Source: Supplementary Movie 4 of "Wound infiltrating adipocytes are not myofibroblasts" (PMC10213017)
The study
The authors punch 2 mm pieces of back skin from newborn mice, culture them for up to five days as a model of skin injury, and use genetic lineage labels and live imaging to compare adipocytes (fat cells) with fibroblasts.

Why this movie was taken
It is one of a series of live recordings of explants at days 0 to 5 of culture; this one is day 3. The skin is from AdipoqCre;R26mTmG mice: cells of the adiponectin (adipocyte) lineage carry membrane GFP (green), and other cells carry membrane tdTomato (red). The yellow spots are not explained in the text. It is a single-panel view of a 3D multiphoton recording, with the explant kept at 37 °C and 5% CO2. The printed clock runs from 0:00:00 to 21:49:48 (h:min:s) over 91 frames, about 14.5 min apart. Scale bar 50 µm.

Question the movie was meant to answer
What do adipocyte-lineage cells do in a day 3 skin explant, in terms of shape and position, over about 22 hours?

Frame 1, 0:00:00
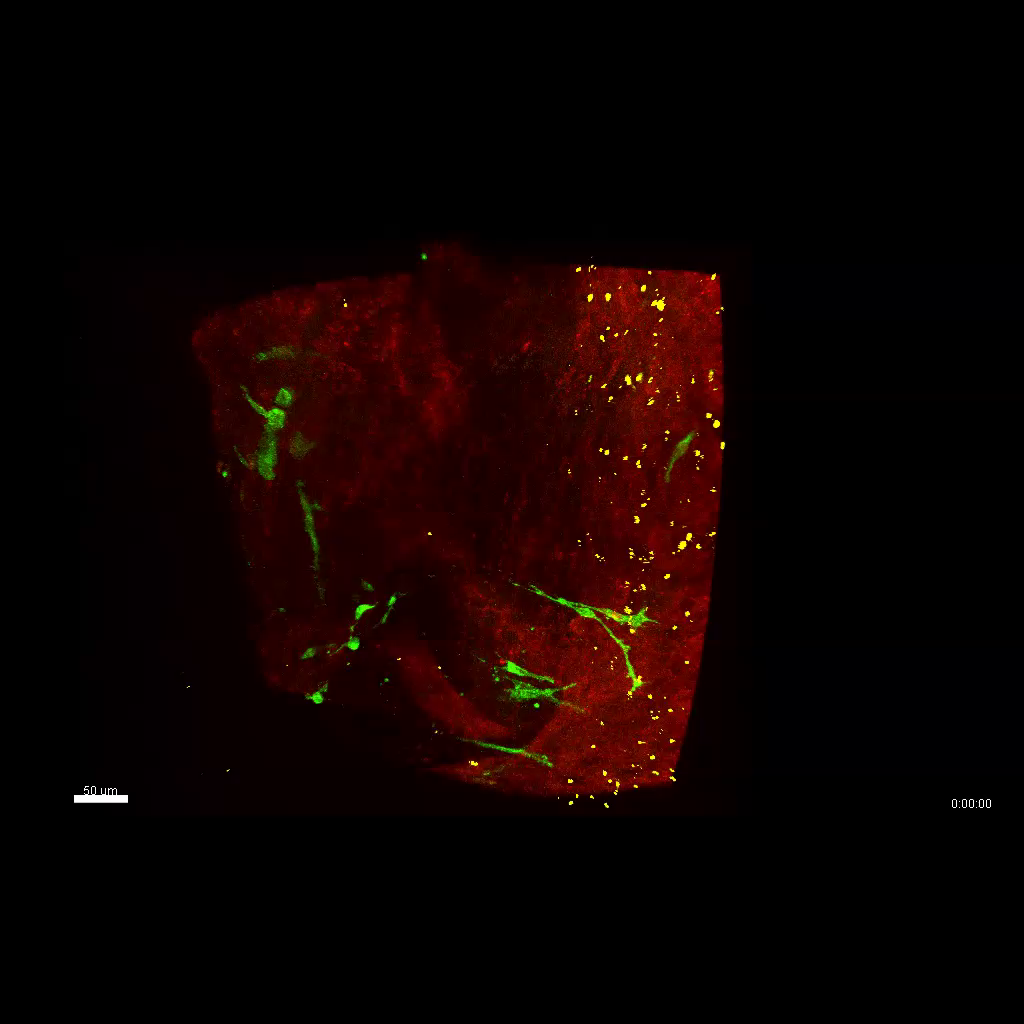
Newborn mouse skin carries a layer of adipocytes beneath and among its dermal fibroblasts, vessels and hair follicles. In adult fat the cell is rounded around one large lipid droplet, but newborn dermal fat is young: it is still patchy shortly after birth, and its first lipid is often in several droplets (PMC3608551). In the day 0 recording of this series the same lineage forms crowded, rounded cells about 15 µm across. Punching out the skin injures this tissue, and the experiment asks how the fat cells respond. Adiponectin-driven Cre permanently switches a cell from membrane tdTomato to membrane GFP, so GFP marks lineage even if the cell later loses its fat or its adipocyte genes, and outlines its shape.

At this day 3 start, adipocyte-lineage cells are sparse and mixed in shape. Several are spindle-shaped or branched, with thin processes and lengths of roughly 90 µm or more, resembling fibroblasts. A chain at the far side still includes rounded bodies about 17 µm across, close to the day 0 size, and other small GFP bodies may be rounded cells or fragments. The tdTomato tissue is mostly diffuse, with a curved band that is possibly a follicle or vessel. Many cells have probably elongated since injury, but one frame cannot show that change, lipid content or migration. The yellow spots remain unidentified.

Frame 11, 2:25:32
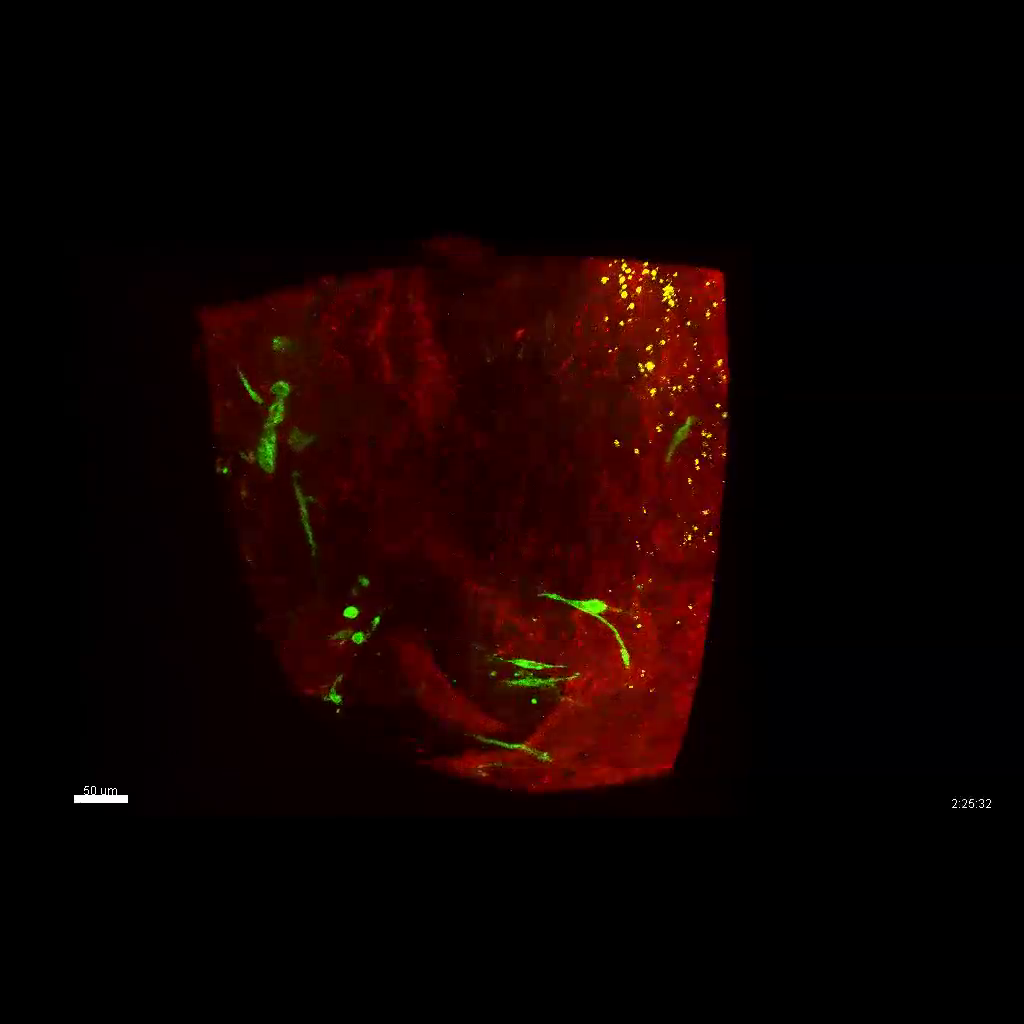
The adipocyte-lineage cells are actively remodelling at day 3, mostly by pulling in processes and shifting their bodies rather than travelling far. The large branched cell near the curved tdTomato band is the clearest case. Its spread end retracts, and the GFP-rich swelling there moves about 40 µm along the long axis to join a second swelling at the branch point by about 1:12, making one compact body. This could be one cell drawing itself in or two overlapping cells coming together; membrane GFP alone does not decide. The curved arm shortens by about 20 µm, while the opposite tip first shortens, then extends again ahead of the moving body. Mature adipocytes are not expected to do this; it resembles fibroblast-like motility, probably driven by actin protrusion at the front and myosin contraction behind.

Within the first hour, one of the linked, elongated bodies across the band rounds up and the others lose some of their connecting processes. Retraction, preparation for division or death could each explain this. Some faint processes may simply have dropped below detection.

The other spindle cells largely hold position, apart from a small common shift of the tissue. The yellow spots thin out, for unknown reasons.

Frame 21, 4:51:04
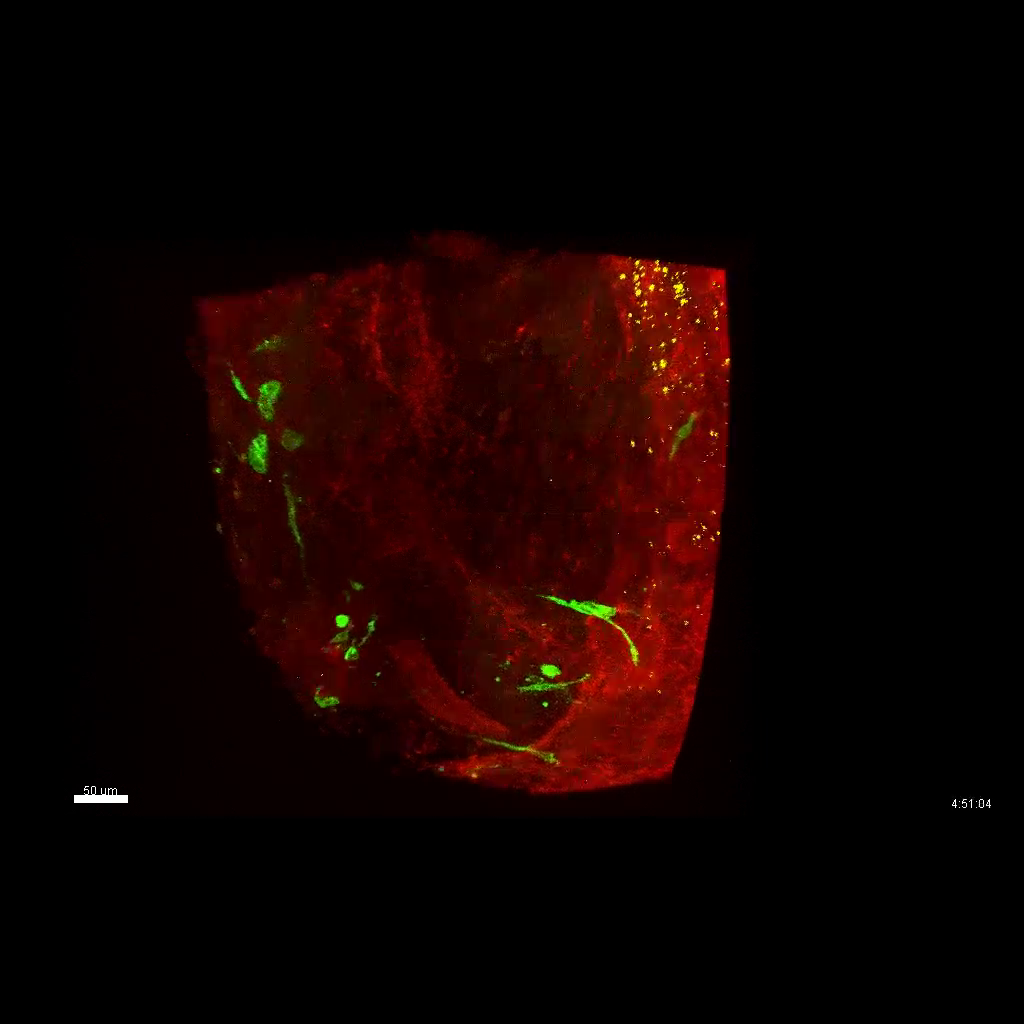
Adipocyte-lineage cells keep changing shape locally, and one spindle cell now contracts into a ball. The upper of the two parallel cells inside the curved tdTomato band draws in both ends over about 70 minutes, going from roughly 65 µm long to an oval body near 20 µm. GFP specks remain to one side of it, perhaps membrane left by retracting processes. It then stays rounded for over an hour without visibly dividing or breaking up, so mitotic rounding, early death and loss of adhesion all remain possible. Its neighbour stays elongated, which argues against a tissue-wide contraction.

The large branched cell has stopped advancing. Its compact body spreads back along the trailing process while the curved arm persists, suggesting intermittent rather than steady movement.

In the chain at the far side of the explant, the neck between bodies disappears, leaving two separate GFP bodies. Touching cells parting seems as likely as division. Most other spindle cells hold position.

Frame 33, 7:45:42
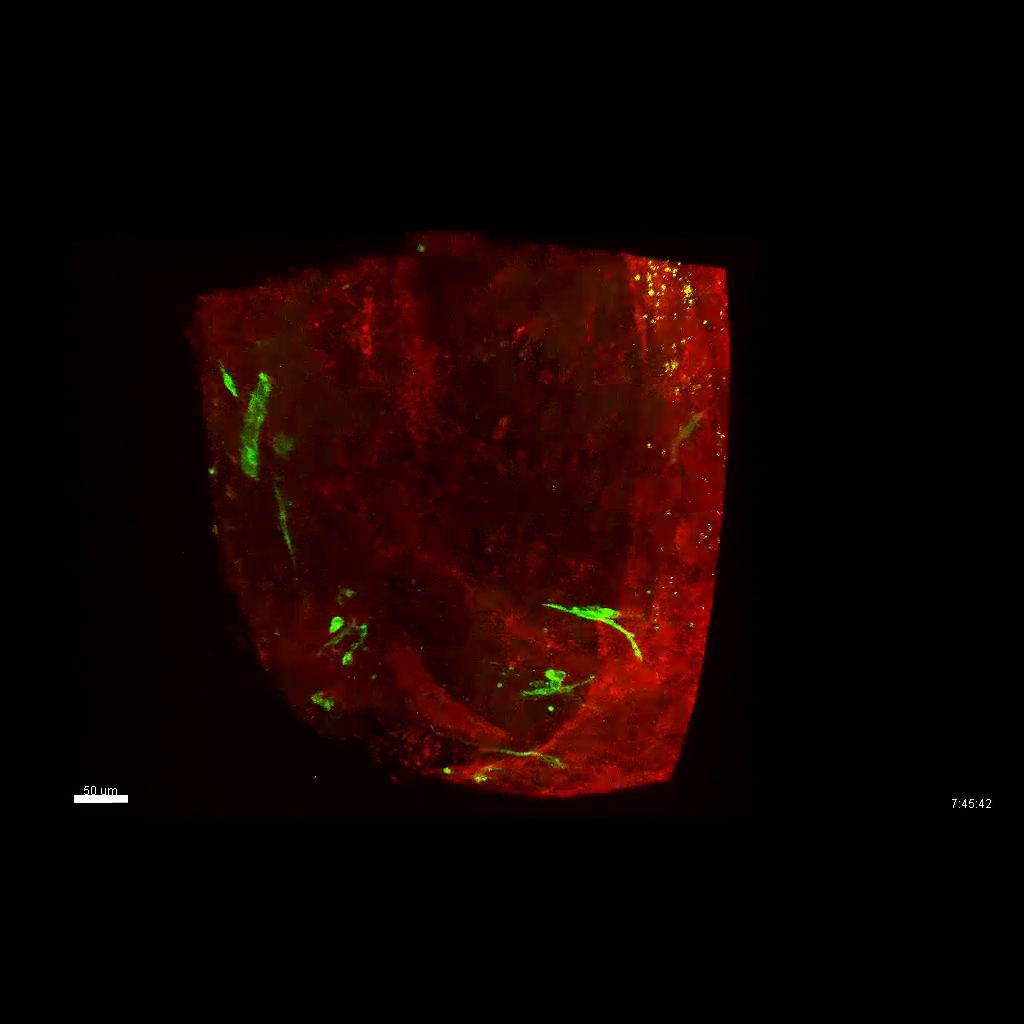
The two separate adipocyte-lineage bodies at the far side of the explant rejoin. Between about 5:20 and 5:50 GFP bridges the gap, and by 6:18 they form one continuous column about 95 µm long, which persists. Its outer ends barely move, so the cells spread into the gap rather than travelling. Probably two cells, perhaps sisters, are re-extending and touching, or one cell is refilling a thinned neck. Fusion need not be involved, since no internal boundary is resolved. Losing the neck was therefore not a lasting separation.

The rounded cell inside the tdTomato band takes a different course. From about 5:50 it becomes a cluster of unequal lobes, one a hollow GFP-rimmed ring reaching its elongated neighbour. It does not respread over the next two hours, so blebbing and early death now seem likelier than division, though unproven.

The large branched cell and other spindle cells largely stay put. Small GFP bodies brighten at the near edge of the explant, possibly fragments or cells entering the imaged depth.

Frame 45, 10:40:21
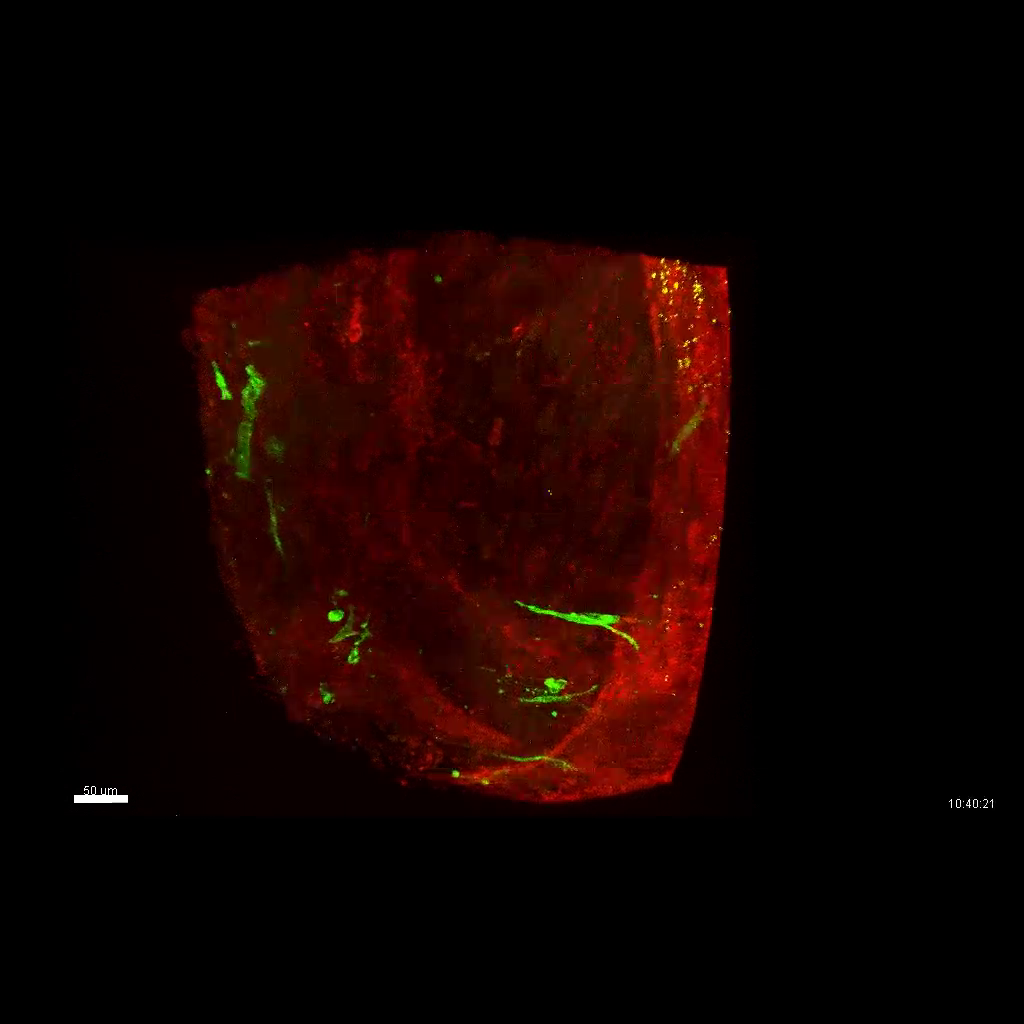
The large branched adipocyte-lineage cell becomes active again, but now toward the end that had been trailing. Its curved arm shortens by about 10 µm up to roughly 9:10, and thins. Overlapping with this, from shortly after 8:00, the opposite process lengthens unevenly and advances about 25 µm in all, while the body stays near its former place. This looks like reversed polarity, with protrusion shifting to the old rear as the old front weakens, so the cell is probing back and forth rather than migrating directionally. Fibroblasts in 3D matrix commonly do this.

The rounded cell near the tdTomato band still does not respread. It remains a cluster of lobes with hollow, GFP-rimmed parts, and GFP specks scatter around it. Two equal daughters have not formed, so blebbing or fragmentation still seems likelier than division, while its elongated neighbour persists.

The rejoined column at the far side narrows and becomes uneven from about 8:45, but stays continuous, so these bodies repeatedly change shape in place. Other spindle cells mostly hold position.

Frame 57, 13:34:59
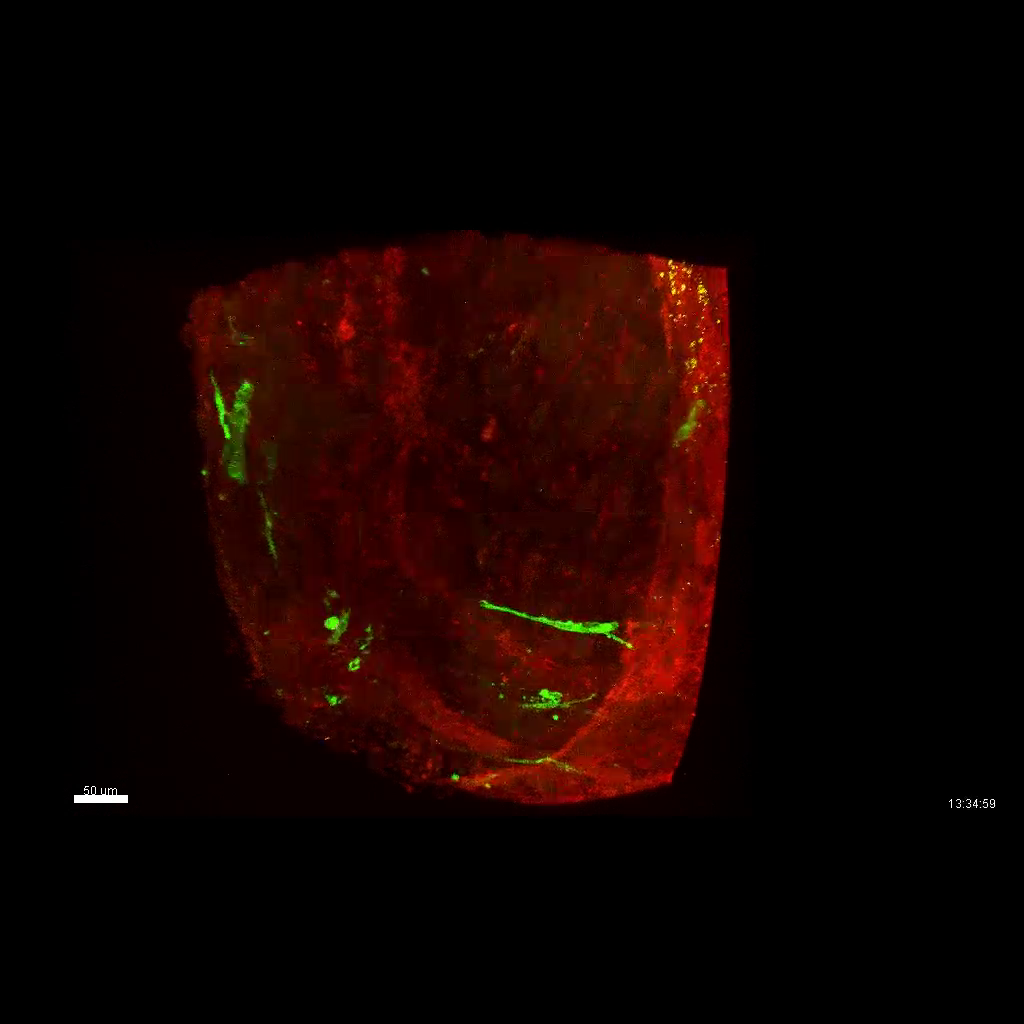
The large adipocyte-lineage cell commits further to its new front: the process toward the tissue interior grows about 30 µm, fairly steadily until about 13:05, then slows. Its body stays almost in place, so the cell stretches to about 140 µm rather than travelling. Meanwhile the old arm shortens by about 10 µm, mostly after 12:30. Probably actin- or microtubule-supported protrusion persists at one end while adhesions weaken at the other. This makes the reversal more sustained than the back-and-forth probing I proposed, though still not migration.

At the far side, a short spindle cell nearly doubles its length to about 60 µm, its leading end running alongside the neighbouring column, which it now reaches or overlaps; contact is not resolved. That column parts into two GFP bodies from about 10:55 to 11:38 and is continuous again by 12:07, supporting repeated separation and re-spreading of adjacent bodies, or a thinning neck, rather than a completed division.

The lobed cell near the tdTomato band still does not recover, and its elongated neighbour now looks thinner and fainter.

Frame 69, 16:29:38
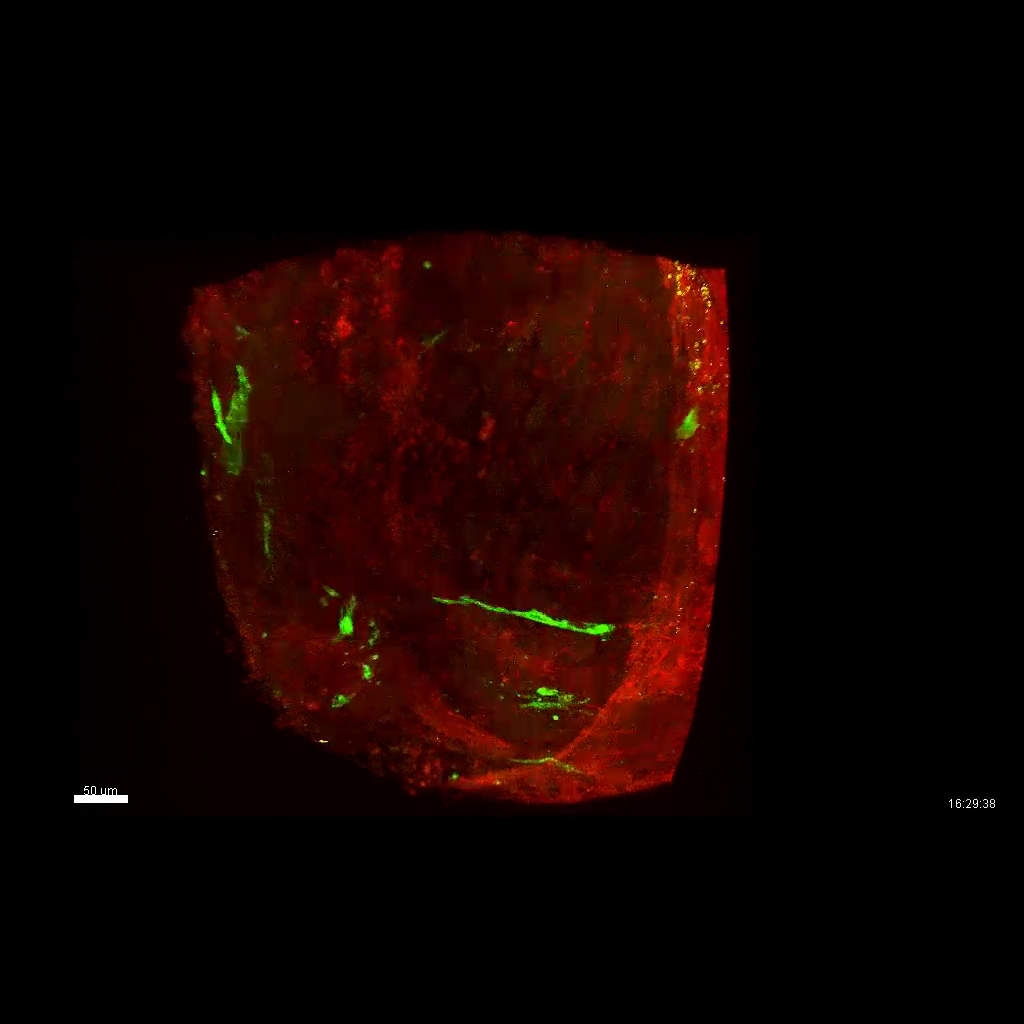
The large adipocyte-lineage cell now begins to move its contents toward the new front. Its leading process, stationary until about 14:04, advances roughly 45 µm into the tissue interior, while the old forked arm is withdrawn, mostly by 15:02, shifting the rear about 20 µm the same way. GFP-rich bulk separates into a swelling about 25 µm further forward and a bulb left at the rear. Front extension outpaces rear release, so the cell stretches to about 170 µm. This probably reflects protrusion, adhesion and delayed contraction of the rear. I earlier called this not migration; it now looks like the start of directional movement.

At the far side the column parts again between about 15:16 and 15:46: its upper body draws back and its lower body rounds up at the tip of the adjacent spindle cell, before GFP bridges the gap by 16:15. Across the tissue, a spindle cell contracts from about 50 µm to a compact body near 35 µm without breaking up.

In the small cluster, the bright rounded body comes to lie on its branched neighbour by about 14:30, so its pear shape may be overlap or contact. Near the tdTomato band, hollow lobes of the fragmented cell bulge over its neighbour, and one begins to pull away.

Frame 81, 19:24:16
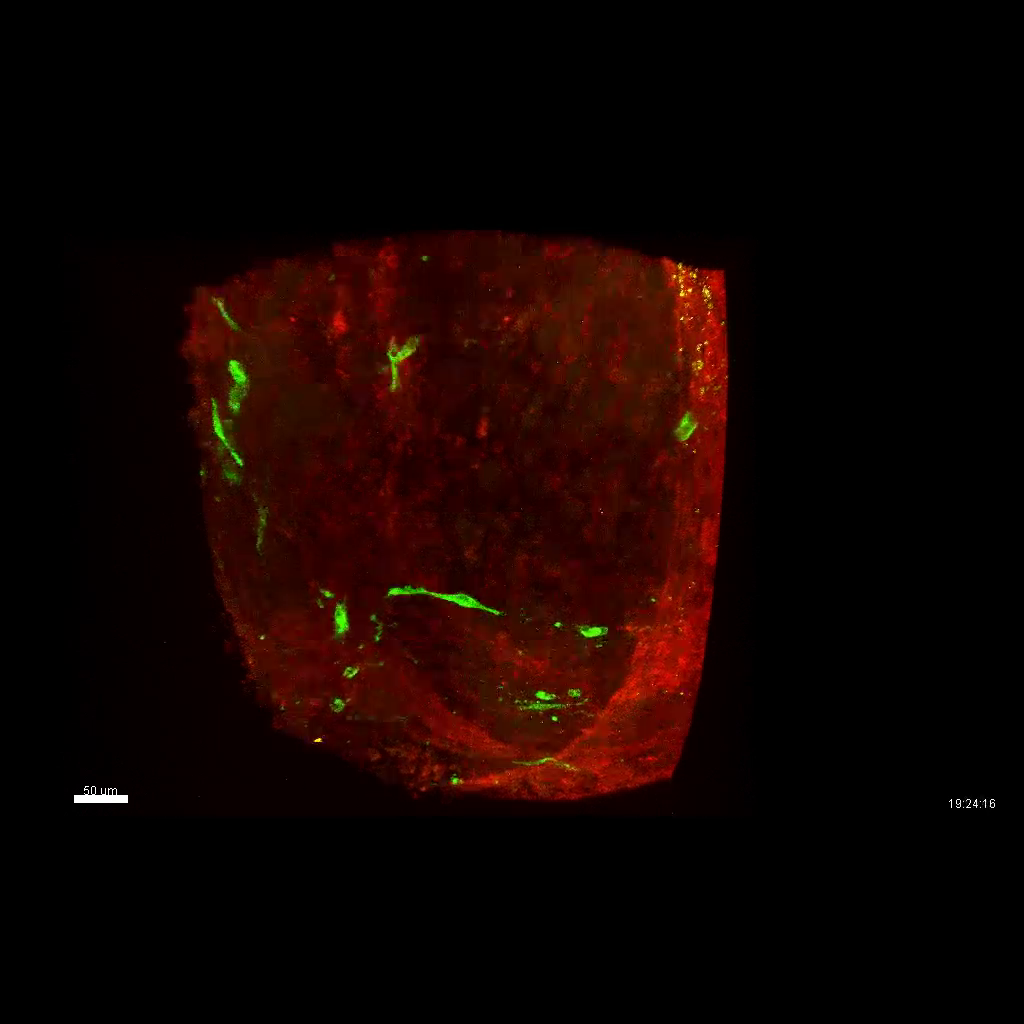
The large adipocyte-lineage cell now translocates. Its leading tip advances about 40 µm into the tissue, while the main body, slow until about 17:57, then moves faster and ends about 65 µm ahead. Its rear link thins and has visibly broken by 18:26, leaving a compact GFP body about 25 µm long and specks along the former path. The moving cell shortens to about 105 µm, consistent with protrusion followed by contraction and rear release. The stranded body could be torn-off cytoplasm or a second cell, even a daughter; two swellings were already present at the start, so the 170 µm length may have spanned two cells.

A faint cell deeper in the tissue probes, withdraws by 17:57, then extends again and forks into a brighter Y. It is probably branching for guidance, though movement into the imaged depth could contribute.

At the far side, the column separates again from about 18:11 as its upper body compacts. The adjacent spindle cell advances its tip about 20 µm and its rear follows by about 10 µm; its body now lies roughly 40 µm beyond its 10:40 position, so it too is slowly moving.

Near the tdTomato band, a hollow GFP-rimmed body about 11 µm across separates from the lobed cell and ends some 28 µm from it. This could be a large bleb, an apoptotic body or a small cell.

